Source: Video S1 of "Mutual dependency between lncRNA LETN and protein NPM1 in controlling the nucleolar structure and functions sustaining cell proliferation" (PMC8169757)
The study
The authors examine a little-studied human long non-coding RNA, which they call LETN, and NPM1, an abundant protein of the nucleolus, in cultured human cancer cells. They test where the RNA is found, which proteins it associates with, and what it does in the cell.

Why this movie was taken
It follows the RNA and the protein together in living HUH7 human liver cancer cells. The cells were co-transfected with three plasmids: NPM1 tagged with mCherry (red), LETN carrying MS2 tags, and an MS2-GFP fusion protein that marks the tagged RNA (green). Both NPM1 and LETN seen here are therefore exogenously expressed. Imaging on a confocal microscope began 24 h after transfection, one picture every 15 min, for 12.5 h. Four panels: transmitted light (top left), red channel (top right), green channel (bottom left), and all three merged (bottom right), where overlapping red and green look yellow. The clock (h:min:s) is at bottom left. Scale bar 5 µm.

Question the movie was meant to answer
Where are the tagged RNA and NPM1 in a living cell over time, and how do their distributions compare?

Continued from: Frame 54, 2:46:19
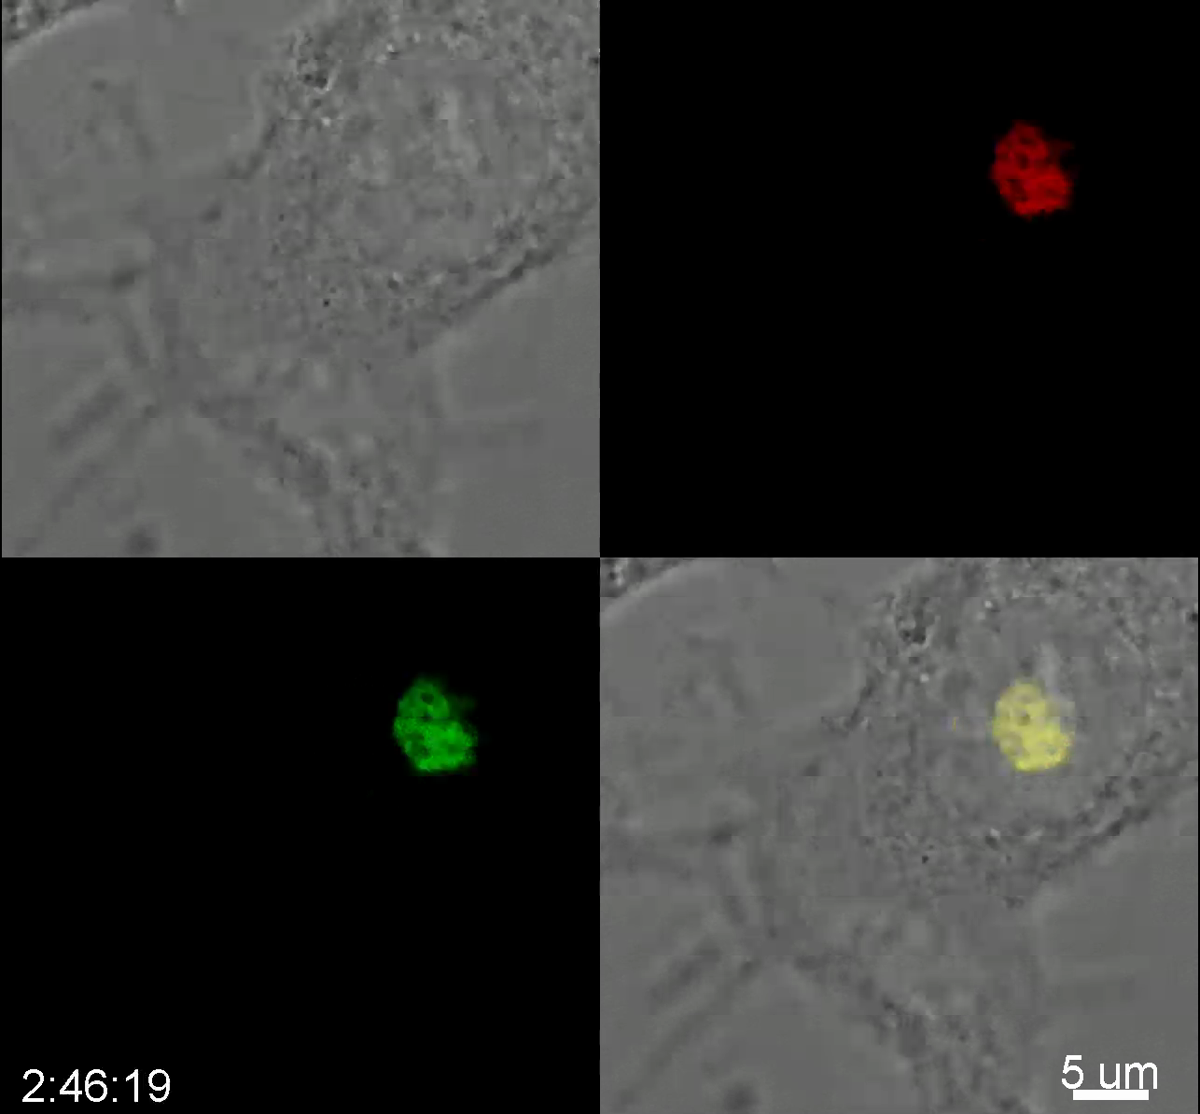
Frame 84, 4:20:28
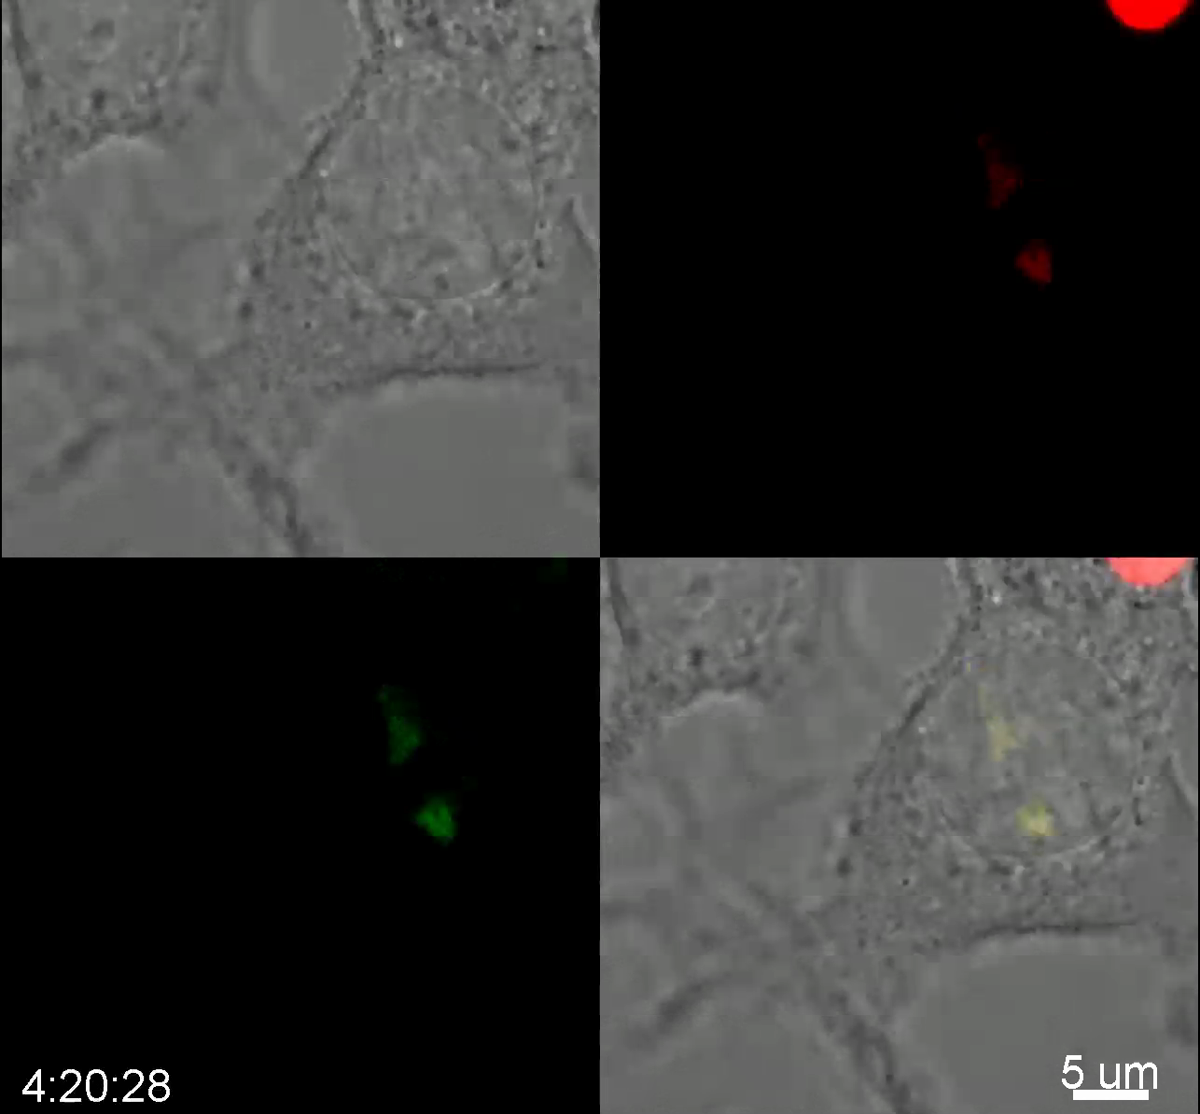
The nucleolus now appears as two dim patches about 6 µm apart, the brighter and more compact one near the nuclear rim, and both contain NPM1 and LETN. The optical section may be grazing two lobes joined out of plane; true fission would need a depth stack to show.

Just before this, a side lobe lengthened into a tail by 3:17, the section thinned to branching strands at 3:33, then returned as a bright mesh at 3:49 and an elongated mass at 4:04. NPM1 and LETN followed every step. The recovery at 3:33–3:49 rules out simple bleaching or irreversible loss for that dimming and favours a shifting cut through an irregular nucleolus, although slow reshaping could contribute.

The nuclear rim remains intact and neither molecule visibly floods the nucleoplasm, so mitotic dispersal is unlikely. The intensely bright NPM1-channel object returns with at most a trace of LETN, so a general loss of mCherry detection does not explain the dim nucleolus.

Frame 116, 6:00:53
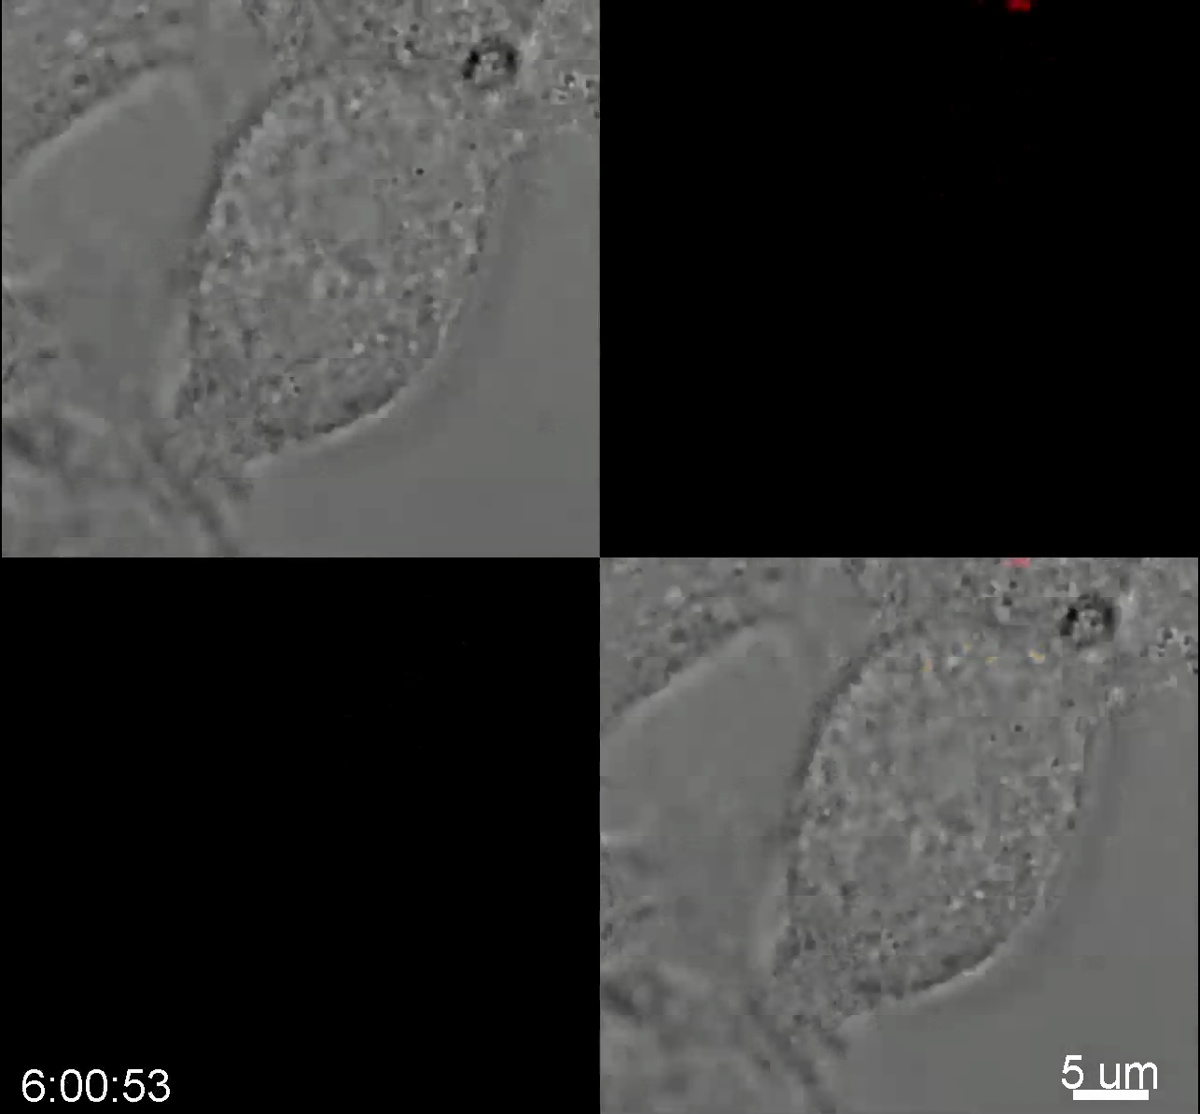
The nucleolus becomes more fragmented in section, and then both NPM1 and LETN drop below detection. At 4:36 they form a compact mass with a tail, which supports my earlier reading of the two patches as joined lobes. From 5:01 to 5:45 they share a beaded band up to about 8 µm long, which breaks up and returns, plus small separate bodies. Some of these bodies have hollow centres in which both molecules are depleted, so the pair still keeps the same internal layout. The nuclear rim is still sharp at 5:45, so this fragmentation happens inside an intact nucleus.

By 6:00, one new image later, neither molecule is detectable in the cell. The cell has also drawn in its lower margin, and granules cover the area where the nuclear rim was visible. Mitotic entry is now a serious possibility: in other cells, NPM1 leaves the disassembling nucleolus, partly for the chromosome surface (PMC4032110), and the diluted pool could be too dim to see. However, no condensed chromosomes or spindle are visible, and a focal plane above or below the nucleus would look similar. A trace of the NPM1-only object persists, so mCherry detection has not failed. Reappearance with the same architecture would favour focus.

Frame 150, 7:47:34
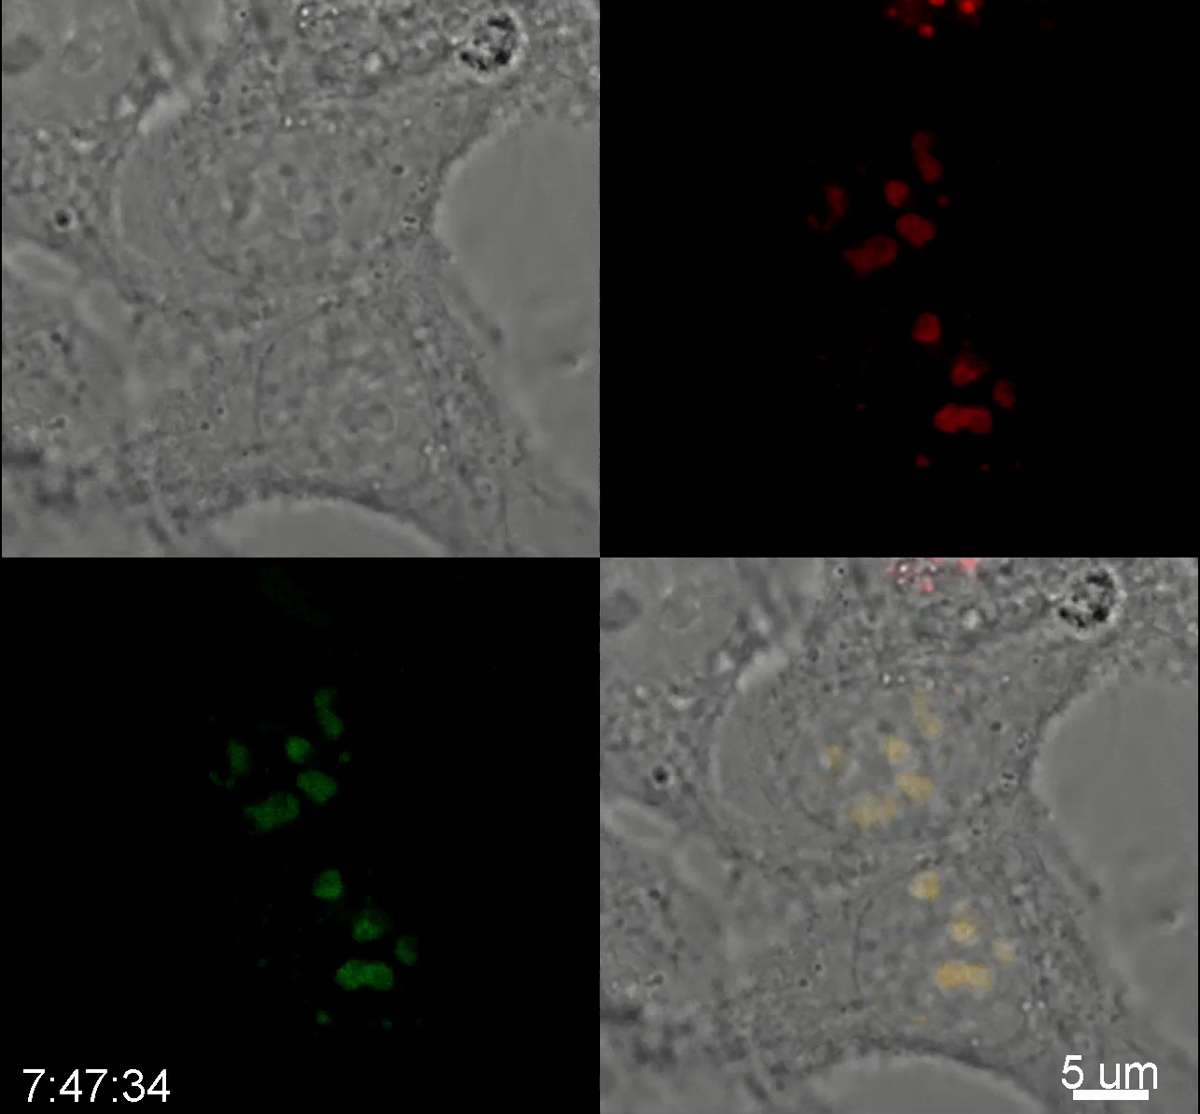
The cell has divided, and each daughter is rebuilding nucleoli that contain both NPM1 and LETN. While neither molecule was detectable, the cell became compact. By about 6:48 two cells were joined at a narrow neck, showing cytokinesis well advanced, and each held a few barely detectable specks. Small shared bodies emerge in the lower daughter at 7:16 and in both by 7:32. By 7:47 the daughters have spread, each with a visible nuclear rim and about four or five larger bodies, in place of the parent's single lobed nucleolus.

NPM1's signal recovers ahead of LETN's. The LETN:NPM1 intensity ratio, near 1 in the parent's fragments at 5:45, is only about 0.5 at 7:16, 0.6 at 7:32 and 0.7 at 7:47, alike in both daughters. Equally dim parts of the parent nucleolus showed no such deficit, so low signal does not explain it. LETN may be recruited more slowly, or MS2-GFP may be slow to re-enter the nucleus and bind the tagged RNA.

Division identifies the loss at 6:00 as mitotic disassembly rather than focus, and the preceding fragmentation was probably partly its beginning. In other cells, Cdk1 activity shuts down rRNA synthesis and loosens NPM1–RNA contacts; mitotic exit reverses this, and nucleoli re-form around several active rDNA clusters. The dispersed pools were probably too dilute to display.

Both molecules return to the same bodies, so their shared location survives nucleolar turnover, though this cannot show which recruits the other.

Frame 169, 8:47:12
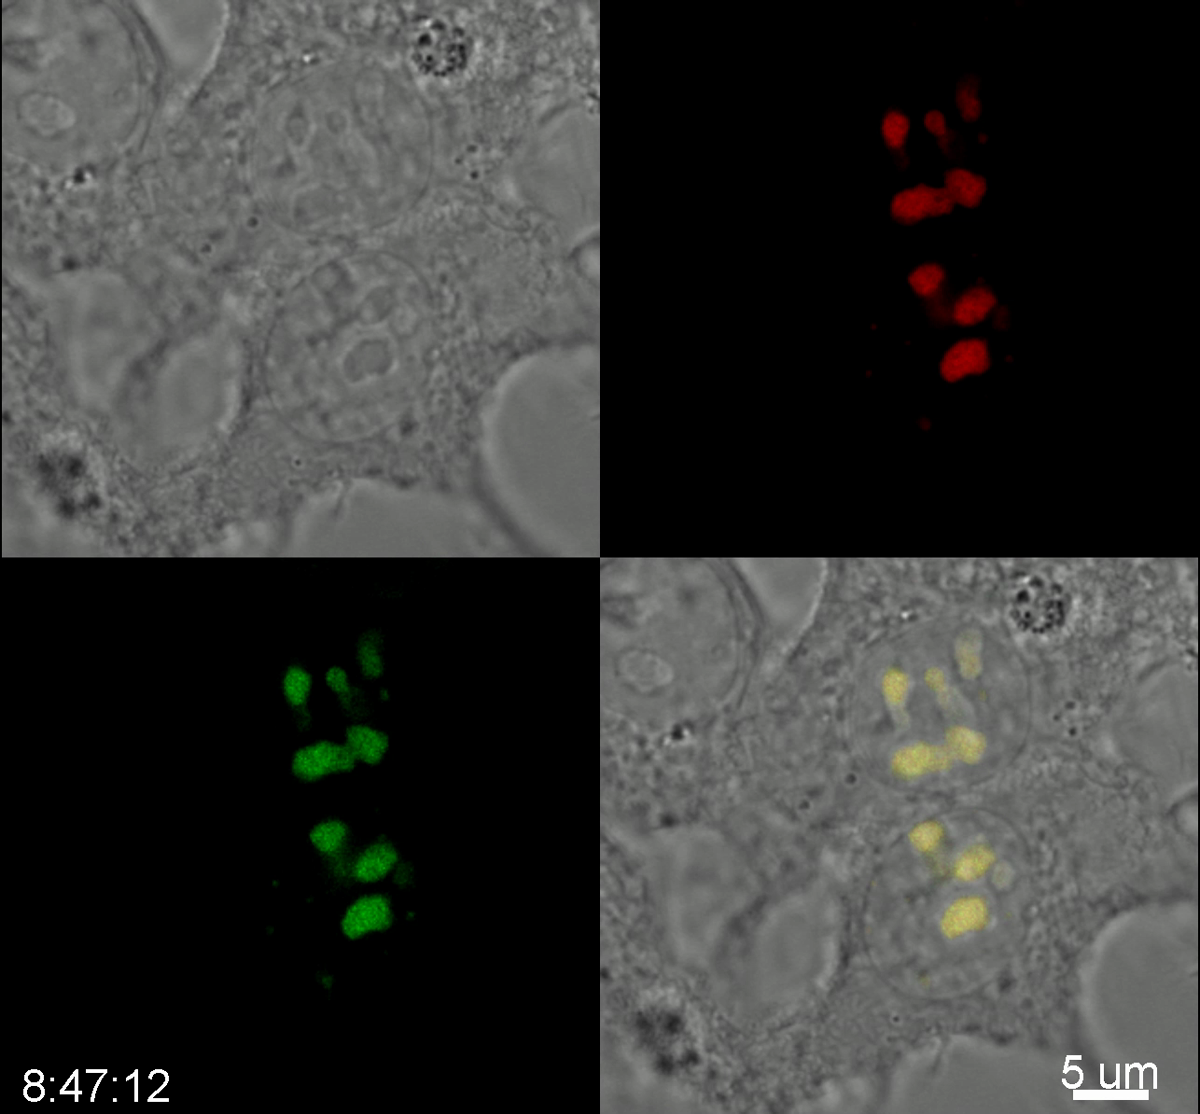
Both daughters are maturing their nucleoli: NPM1 and LETN brighten together across successive new images and concentrate in fewer, denser bodies with sharper edges. The gain persists through focus changes and occurs in both cells, so real accumulation is likely. In other cells, resumed rRNA synthesis supplies the RNA that holds NPM1 in the granular component; new synthesis of the tagged molecules may add to it.

LETN catches up with NPM1 over this hour. The LETN:NPM1 intensity ratio climbs from about 0.7 at 7:47 to 0.83 at 8:15 and 0.94 at 8:47, close to its value in the parent before division, and does so equally in both daughters. Bleaching is an unlikely cause, because NPM1-mCherry brightens throughout and the ratio first fell across mitosis. Late arrival of LETN fits, as does slow rebinding of the MS2-GFP reporter to the RNA.

In the upper daughter, two bodies separated by a gap at 8:15 are touching by 8:47, forming one dumbbell. In the lower, a two-lobed bar shortens into an oval about 3 µm long. This fits liquid-like fusion and rounding as nucleoli coalesce toward the parent's single-nucleolus state, although tilt or overlap in depth could mimic both.

The same bodies now stand out in transmitted light inside smooth nuclear rims, confirming that LETN and NPM1 occupy dense nucleoli rather than separate reporter aggregates.

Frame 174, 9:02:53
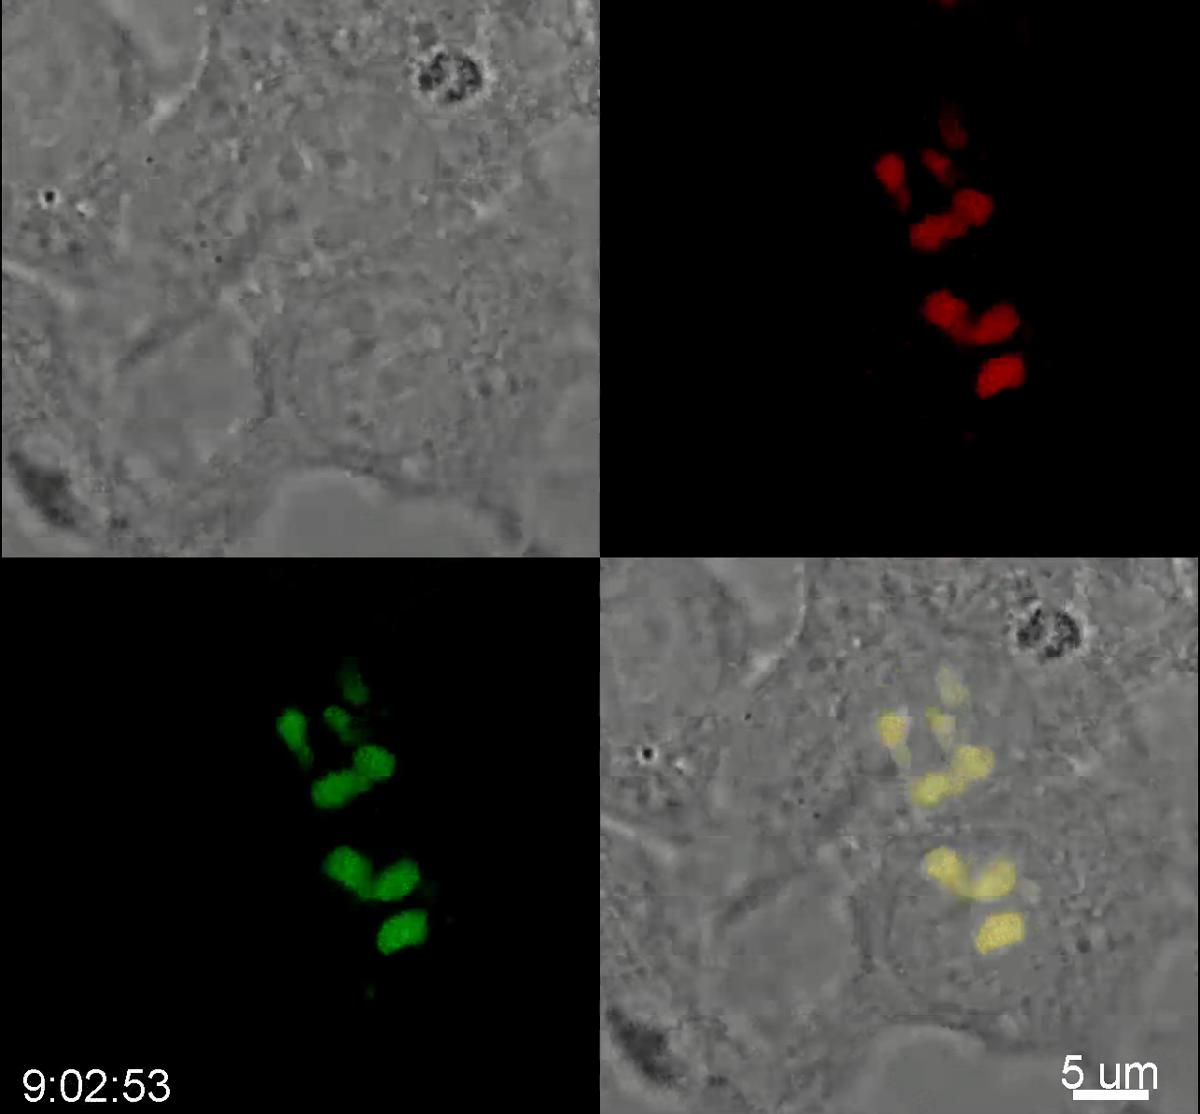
Both daughters keep NPM1 and LETN together as their nuclei probably turn: each set of nucleoli swings counterclockwise by about 15° with its spacing nearly unchanged, while neighbouring dark bodies show no matching turn. Several separate nucleoli moving as one array fits rotation of the nucleus, with chromatin holding them in place, better than nucleoli drifting independently inside it.

In the lower daughter, two nucleoli previously linked by only a faint haze now share a bright bridge containing both molecules, forming a V about 5–6 µm across. Its lobe centres are only slightly closer, so this may be early fusion of granular components. The bridge could also have entered the focal plane, since transmitted-light focus changed and the nuclear rims blurred.

The upper dumbbell has not rounded; if its lobes are truly fused, relaxation is slow, perhaps because their rDNA is tethered to different chromosomes. LETN still shows no nucleolus without NPM1, and neither molecule visibly spreads into the nucleoplasm.

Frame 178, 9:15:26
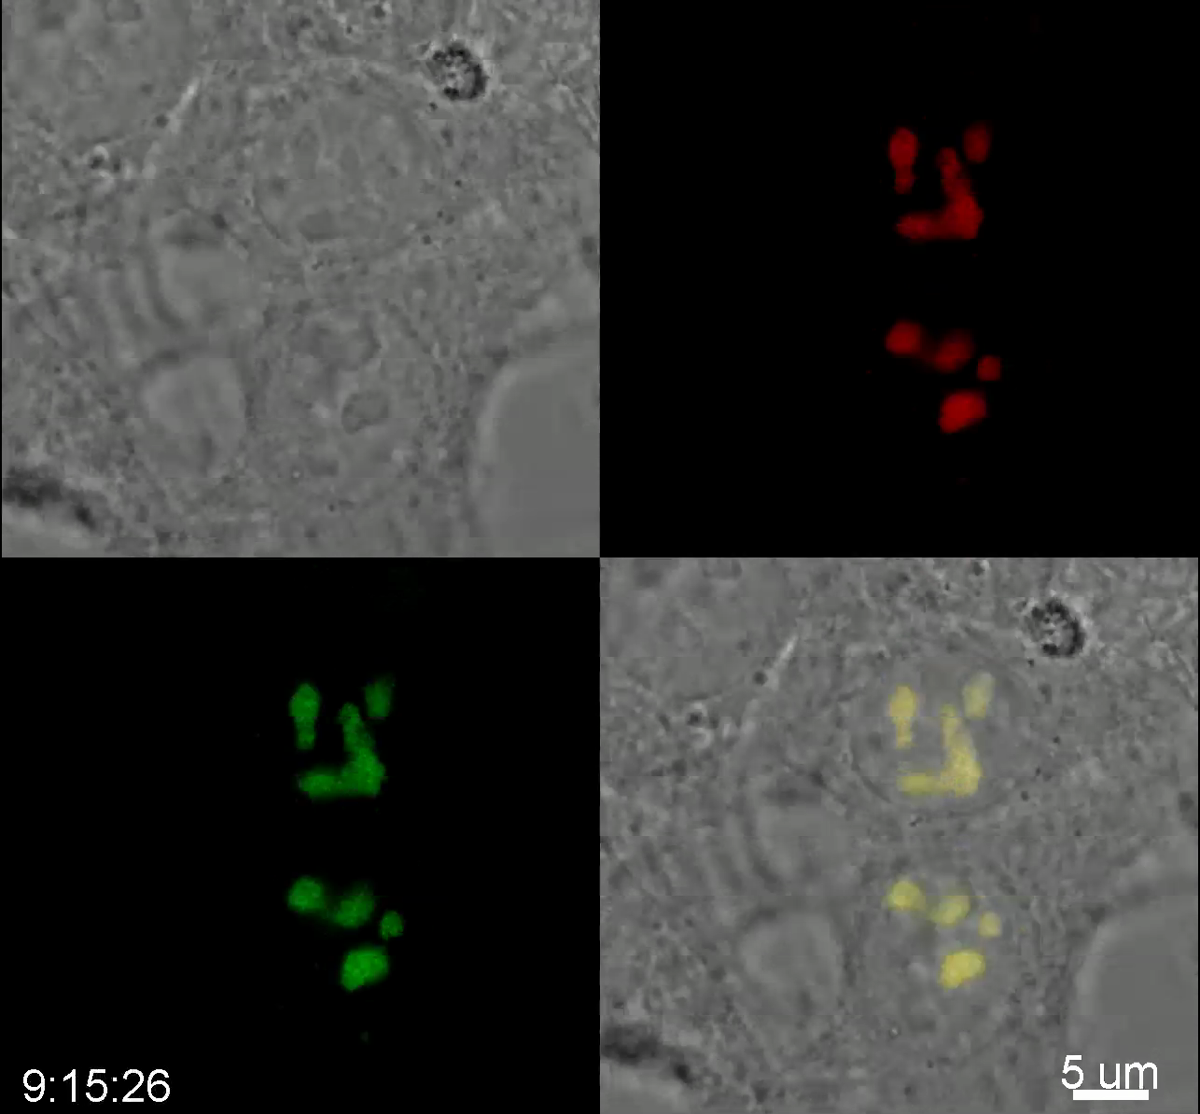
The upper daughter's nucleus probably turns back: its nucleoli swing clockwise by about 20–30° as an array, all in the one new image, reversing the earlier counterclockwise swing. The lower array barely turns, so the two nuclei now rotate independently. Their nucleolar groups also move roughly 2–3 µm apart, more than common stage drift would give, so the daughters are probably still separating and spreading.

In the upper daughter, a nucleolus that was separate now meets the dumbbell, forming an L that contains both NPM1 and LETN. This could be early coalescence. However, the nuclear rim has sharpened, so the focal plane has shifted and overlap in depth is possible. In the lower daughter, the bridge in the V fades, weakening my reading of early fusion there. A small nucleolus brightens beside it exactly where a faint trace lay before, so it probably came into focus rather than formed anew.

NPM1 and LETN share every one of these changes, including the new body and the fading bridge.

